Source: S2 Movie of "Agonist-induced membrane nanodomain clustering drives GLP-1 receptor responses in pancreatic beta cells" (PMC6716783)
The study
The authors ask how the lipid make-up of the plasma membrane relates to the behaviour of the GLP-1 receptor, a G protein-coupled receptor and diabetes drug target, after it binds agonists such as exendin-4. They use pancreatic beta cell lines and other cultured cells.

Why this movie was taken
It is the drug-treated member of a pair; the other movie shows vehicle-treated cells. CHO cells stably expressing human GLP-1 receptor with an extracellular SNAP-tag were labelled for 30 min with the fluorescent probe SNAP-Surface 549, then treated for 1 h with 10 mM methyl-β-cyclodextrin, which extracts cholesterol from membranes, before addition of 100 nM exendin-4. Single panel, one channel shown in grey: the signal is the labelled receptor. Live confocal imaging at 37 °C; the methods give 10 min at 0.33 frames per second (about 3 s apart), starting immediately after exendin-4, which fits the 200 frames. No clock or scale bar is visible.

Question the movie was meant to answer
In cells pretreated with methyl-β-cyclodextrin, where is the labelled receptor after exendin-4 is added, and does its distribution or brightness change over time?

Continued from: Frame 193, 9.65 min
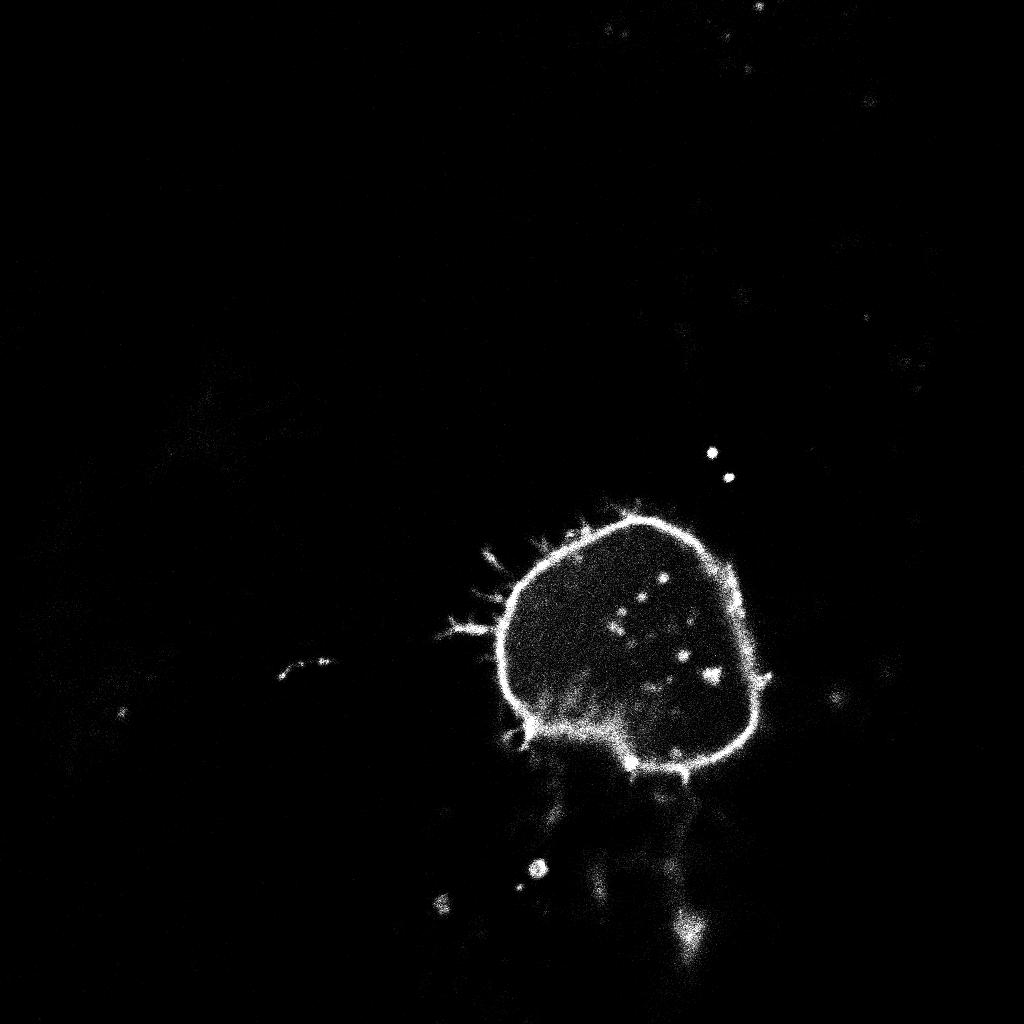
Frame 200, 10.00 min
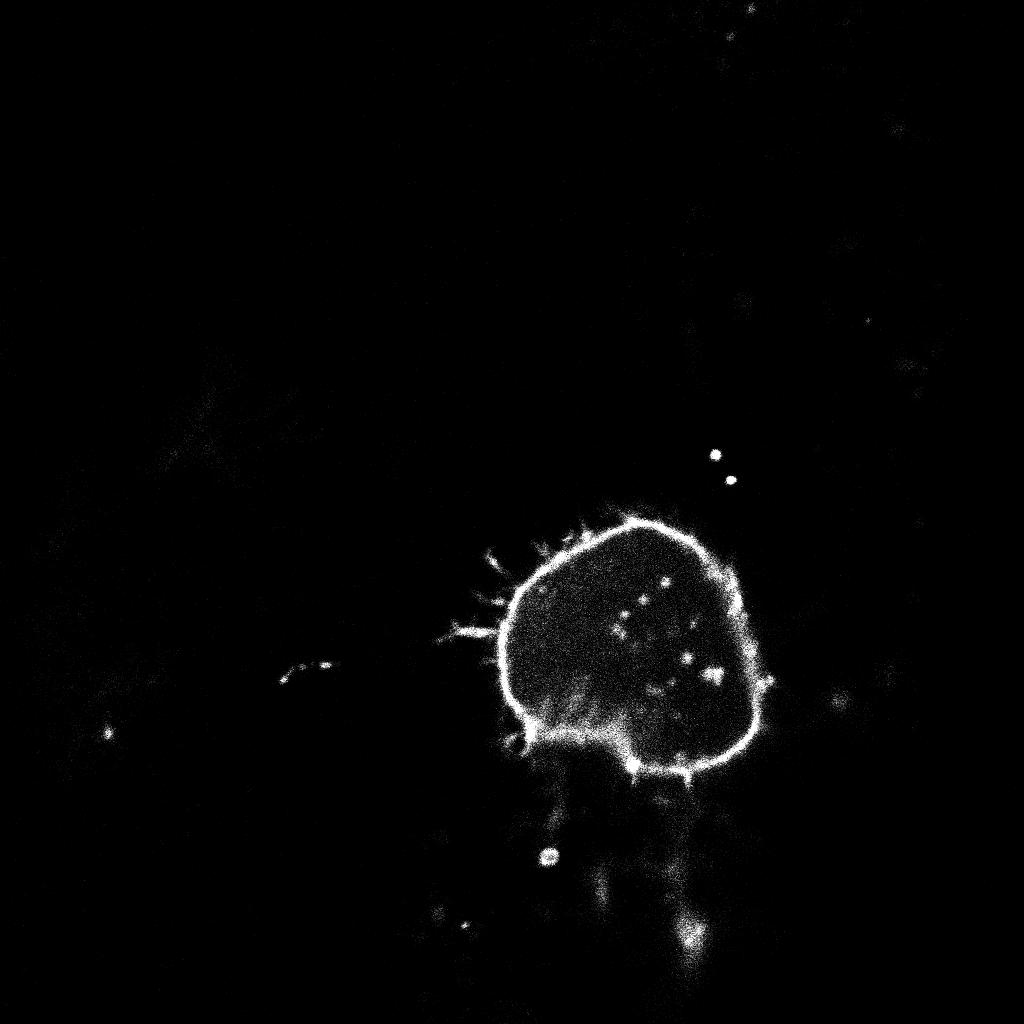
After 10 min of exendin-4, the cell still keeps most of its GLP-1 receptor in the plasma membrane, with a continuous rim and internal puncta holding nearly the same arrangement. Taken over the whole recording, receptor shows no obvious shift from surface to endosomes; more puncta are visible than at the start, but their number has risen and fallen with focus. Cholesterol extraction probably hinders receptor gathering or uptake, but this movie alone cannot exclude weaker agonist binding or general cyclodextrin effects on endocytosis.

A faint vesicle appears beneath the upper-left membrane by 9.85 min, lies nearer the rim at 9.90 min, then slightly deeper again. This resembles the back-and-forth of earlier endosomes, not inward travel after budding. The spot against the inner face of the lower rim has stayed put for about 3 min, and the lobed cluster spreads slightly, as tethered endosomes would.

Outside, the small dot leaves its ring-shaped vesicle and crosses to the other one, slowing beside it in the last few frames as that vesicle leaves focus. Any first tether was temporary, and a drifting particle is again plausible.

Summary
The GLP-1 receptor signals from the plasma membrane and, in untreated cells, is known to cluster and enter endosomes within minutes of exendin-4 binding; in beta cells exendin-4 raises its association with clathrin patches (PMC12021413). Cholesterol supports the membrane domains and bending this uses. In this cholesterol-depleted cell, the receptor forms a smooth, continuous surface rim at 0 min, with a few vesicles already inside, probably from uptake before agonist. The rim persists through 3.17, 6.68 and 10.00 min without obvious dimming or lasting clusters. Vesicles move and rearrange: those beneath the upper-left membrane come and go, central ones mostly hold their pattern later on, and a lobed group near the straight side repeatedly loosens and tightens. The section also shifts. The outline loses about a sixth of its area in the first 3 min, and interior haze and visible puncta increase, peaking near 7.99 min. Haze halves and the puncta drop by nearly half within 3 s at 8.04 min, then both return. That fits a section nearing sloping, folded membrane by the attached side better than receptor entering the cytoplasm.

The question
After exendin-4, most labelled receptor in this section stays at the plasma membrane for 10 min, with a minority in vesicles, some present from the start. The frames at 0.00, 3.17, 6.68 and 10.00 min show this retention. No receptor can be followed securely from a forming pit into the cell; the closest case is a bump on the inner face of the lower rim that gives way to a faint spot just inside at 7.94 min and is lost by 8.09 min. The paired vehicle cell looks very different: its rim is already uneven and its interior rich in puncta in the first frame, and by the end the rim is a row of bright beads joined by dimmer membrane. Peak brightness along that rim varies by about 45% of its mean at the start and 65–75% late on, against about 7% and 22% here. So treatment goes with a smoother, retained surface pool, but part of the difference exists before any agonist response could be complete. The movie answers the location question clearly for this cell, but change over time only partly: puncta counts follow focus, a near-saturated rim could hide modest loss, and one section could miss slow uptake. One cell per condition cannot prove that cholesterol loss is the cause; more cells, cholesterol repletion and evidence of agonist binding are needed.

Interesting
First, neighbouring vesicles differ in mobility: the lobed group and central puncta stay confined while others approach and leave the rim. At 7.44 min a long-stationary vesicle vanishes as a similar one appears about a third of the cell away, and that one then reaches the rim. This could reflect different endosome types, cytoskeletal tethers or rapid transport. I am moderately sure of the difference, less of its cause. Fast volumetric imaging with Rab5, Rab7 and Rab11 markers, with and without nocodazole, would test it.

Second, the long receptor-bearing process is continuous at 3.17 min, shows a gap from about 4 min and stays in separate segments, with the outer piece still there at 10.00 min. It could be a retraction fibre thinning or breaking, perhaps because cholesterol loss alters membrane tension. A process leaving the section is equally plausible. Z-stacks with a membrane dye, plus cholesterol repletion, would distinguish these.

Third, a spot stays against the inner face of the lower rim from about 6.9 min to the end. It might be a pit that gathers receptor but cannot pinch off, as cholesterol loss could cause, or just a docked vesicle or a fold beside a neighbouring projection. I am sure it persists and unsure what it is. Imaging clathrin and dynamin with the receptor near the attached membrane would tell.

